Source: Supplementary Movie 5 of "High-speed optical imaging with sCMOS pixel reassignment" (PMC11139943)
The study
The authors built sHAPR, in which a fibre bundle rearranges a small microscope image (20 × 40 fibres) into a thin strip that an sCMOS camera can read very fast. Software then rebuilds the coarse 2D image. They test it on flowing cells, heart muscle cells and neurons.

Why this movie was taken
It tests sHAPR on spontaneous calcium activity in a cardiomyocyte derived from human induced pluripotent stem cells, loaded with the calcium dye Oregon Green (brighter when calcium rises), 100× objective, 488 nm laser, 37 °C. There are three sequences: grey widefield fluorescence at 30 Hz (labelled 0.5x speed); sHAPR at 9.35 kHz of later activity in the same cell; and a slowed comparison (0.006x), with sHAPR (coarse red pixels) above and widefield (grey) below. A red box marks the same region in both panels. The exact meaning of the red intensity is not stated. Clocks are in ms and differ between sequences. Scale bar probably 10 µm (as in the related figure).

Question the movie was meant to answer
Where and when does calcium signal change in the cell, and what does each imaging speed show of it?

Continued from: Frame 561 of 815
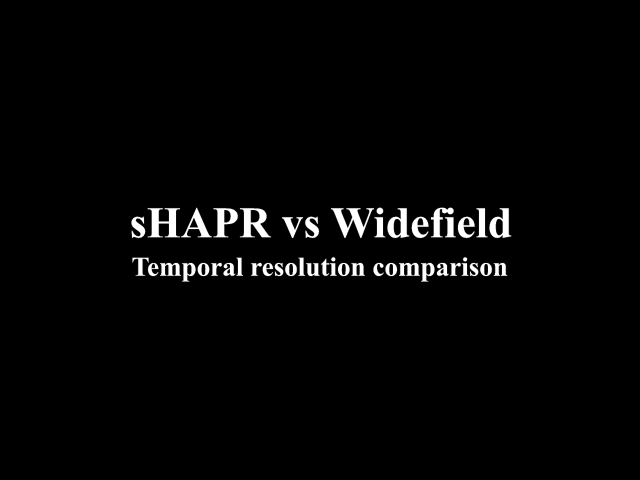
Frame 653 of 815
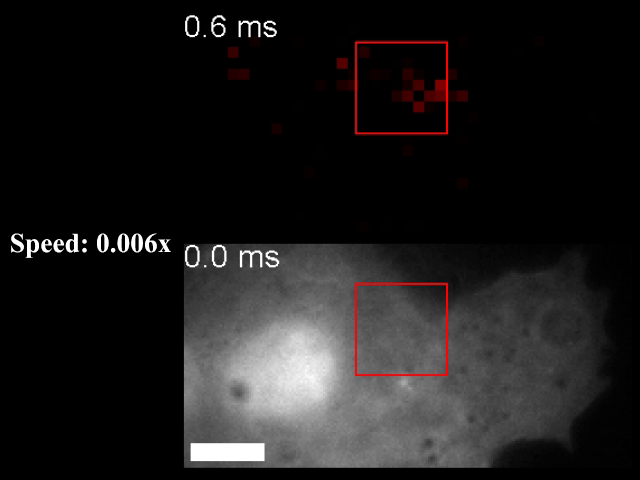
The cell may be releasing calcium locally in the cytoplasm between the rounded probable nucleus and the pointed lobe, next to the concave cell edge. At 0.6 ms a dozen or so adjoining sHAPR fibres light up there, against mostly isolated ones elsewhere, so the grouping favours a real local signal over noise. The patch spans nearly 10 µm if the bar is 10 µm, wider than a typical spark and too far for calcium to diffuse in 0.6 ms. Several ryanodine-receptor clusters may be open, or release may have begun before this clock started; one image cannot show a rise.

The probable nucleus, brightest in widefield, is almost dark in sHAPR. The sHAPR display therefore probably shows change above a baseline or threshold rather than raw dye brightness, so its dark areas need not be thin cytoplasm. Widefield shows no distinct release in the box, but resting dye could hide a weak one, and the two recordings may capture different activity.

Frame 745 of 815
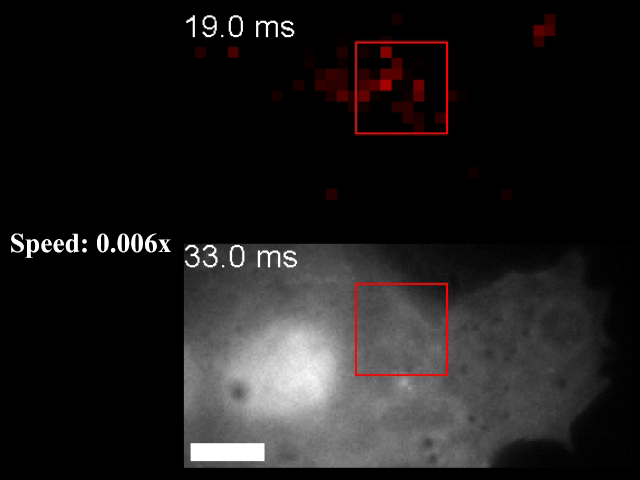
The cell keeps releasing calcium in the cytoplasm beside its concave edge, and the active zone spreads toward the probable nucleus. The patch seen at 0.6 ms strengthens by 3.9 ms and recurs in neighbouring fibres, so a real local signal now looks likelier than noise. Around 9.8 to 12.6 ms it broadens on both sides; by 19.0 ms most of it lies on the nuclear side, near that region's upper border.

The signal's centre shifts only about 4 µm toward the nuclear side between roughly 8 and 18 ms, partly because the lobe side dims. That is still several times faster than the 100 µm/s or so of a typical cardiac calcium wave, so separate ryanodine-receptor sites firing in overlapping succession are more plausible than one travelling front. The lobe side fades between 12.6 and 15.8 ms, too quickly for SERCA, so thresholding or a display of signal change probably exaggerates it. Weak signals elsewhere are too brief to call release.

Widefield supplies one new image, its clock at 33.0 ms. It shows calcium raised by roughly 10 to 20% in a patch about 4 µm across in the box, so a local release appears complete in a single step, with no view of how it grew.

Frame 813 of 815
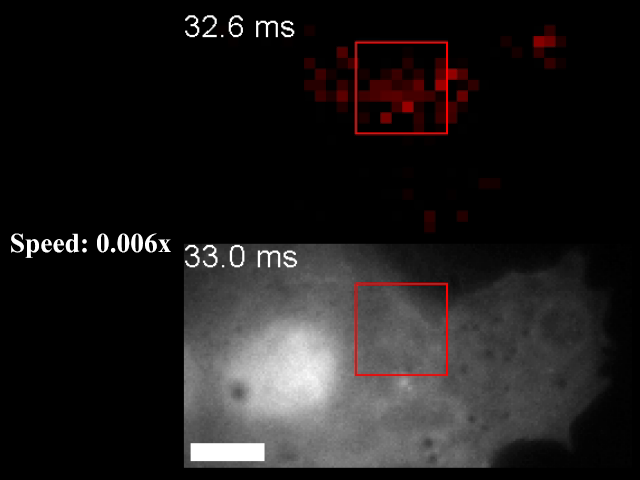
The cell keeps releasing calcium throughout the concave-edge zone, which grows denser and wider. The lobe side refills by about 24 ms, signal reaches the start of the lobe by 26 ms, and the nuclear side, once reached, stays active. The nuclear-side shift I described at 19.0 ms was therefore really an expansion, with a flickering lobe side. Signal in the zone roughly doubles between the start and 24 to 27 ms. This clip is a slowed replay of the start of the local wave near 1500 to 1535 ms of the preceding recording, which went on to spread into mid-cell, so the signal is early wave recruitment and not just noise.

Near its centre, a compact group about 3 to 5 µm across is strongest around 28 to 30 ms and weaker by 32.6 ms. It may be a few ryanodine-receptor clusters opening together, but it barely exceeds the flicker around it. A small group at the upper lobe persists throughout; it overlies the site where the large waves start, so I dismissed it too readily, and it may be weak release there.

The widefield image stays fixed at 33.0 ms. Its brightening in the same zone confirms where this cell releases calcium, but it comes from a separate recording.

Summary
This stem-cell-derived cardiomyocyte repeatedly releases stored calcium without any stimulus. In cardiomyocytes, ryanodine receptors release calcium from the sarcoplasmic reticulum, and SERCA and the sodium-calcium exchanger clear it. In widefield, a wave was already passing from the lobe into the cell body at time zero. Local releases followed in the upper lobe (495, 1353 and 1947 ms) and beside the concave edge (1683 and 2244 ms). At 2706 to 2739 ms two sites fired, merged and became a wave through the lobe and mid-cell, and a new release was growing at 3267 ms.

In later sHAPR activity, two local sites released calcium by 65 to 100 ms. From 397 ms, a wave started in the upper lobe, filled it and weakened in mid-cell. The lobe dimmed after about 800 ms and was nearly dark by 1262 ms. A small local wave spread from the concave edge at about 1500 to 1730 ms. A second large wave began in the upper lobe at 2293 ms, filled the lobe by 2530 ms and was joined by a weaker far-half rise, still present at 2962 ms. All three fully recorded large waves moved at about 100 to 110 µm/s, and the halves did not rise together, so store-driven waves are likelier than action potentials. No contraction was detectable in widefield.

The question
The movie answers this well for place and moderately for time. Both methods locate recurrent release in the upper lobe and beside the concave edge, and both follow the waves, which are slow enough for 30 Hz. Widefield shows anatomy, sparks growing and two sites merging into a wave (2706 to 2772 ms). sHAPR adds detail within one widefield interval: in the slowed comparison (frames 653 to 813), signal beside the concave edge roughly doubles and widens toward the probable nucleus over about 25 ms, while widefield shows a release there in a single step between its two images. The two clips come from separate recordings, so this compares similar events, not one event. Thresholding, coarse fibres, noise and probable bleaching leave exact millisecond onsets and sHAPR amplitudes uncertain.

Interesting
First, the upper lobe fired again and again: at least four times in widefield, and near 65 to 100, 397 and 2293 ms in sHAPR. It may hold sensitive ryanodine receptors or well-loaded stores. I am very sure of the recurrence, less of its cause. Longer recordings followed by ryanodine-receptor staining, with tetracaine or ryanodine to alter release, would test this.

Second, some releases stayed local while others became waves. The widefield wave followed two sites firing within about 33 ms of each other. In sHAPR, the first wave stalled in mid-cell when the far half had recently been active, while the second, after a quiet period, came with a far-half rise. Neighbouring sources adding together, and stores having time to recover, could decide the outcome. I am moderately sure of the pattern, but few events were seen. Triggering one or two sites by local photorelease of calcium at varied intervals, with a low-affinity store indicator, would test it.

Third, the rounded region rose with the cytoplasm but cleared several hundred milliseconds later, suggesting slow nuclear calcium, which could influence gene regulation. I am fairly sure of the slow decay, less that this is a nucleus. A DNA stain and a nucleus-targeted calcium sensor, imaged confocally, would test both.

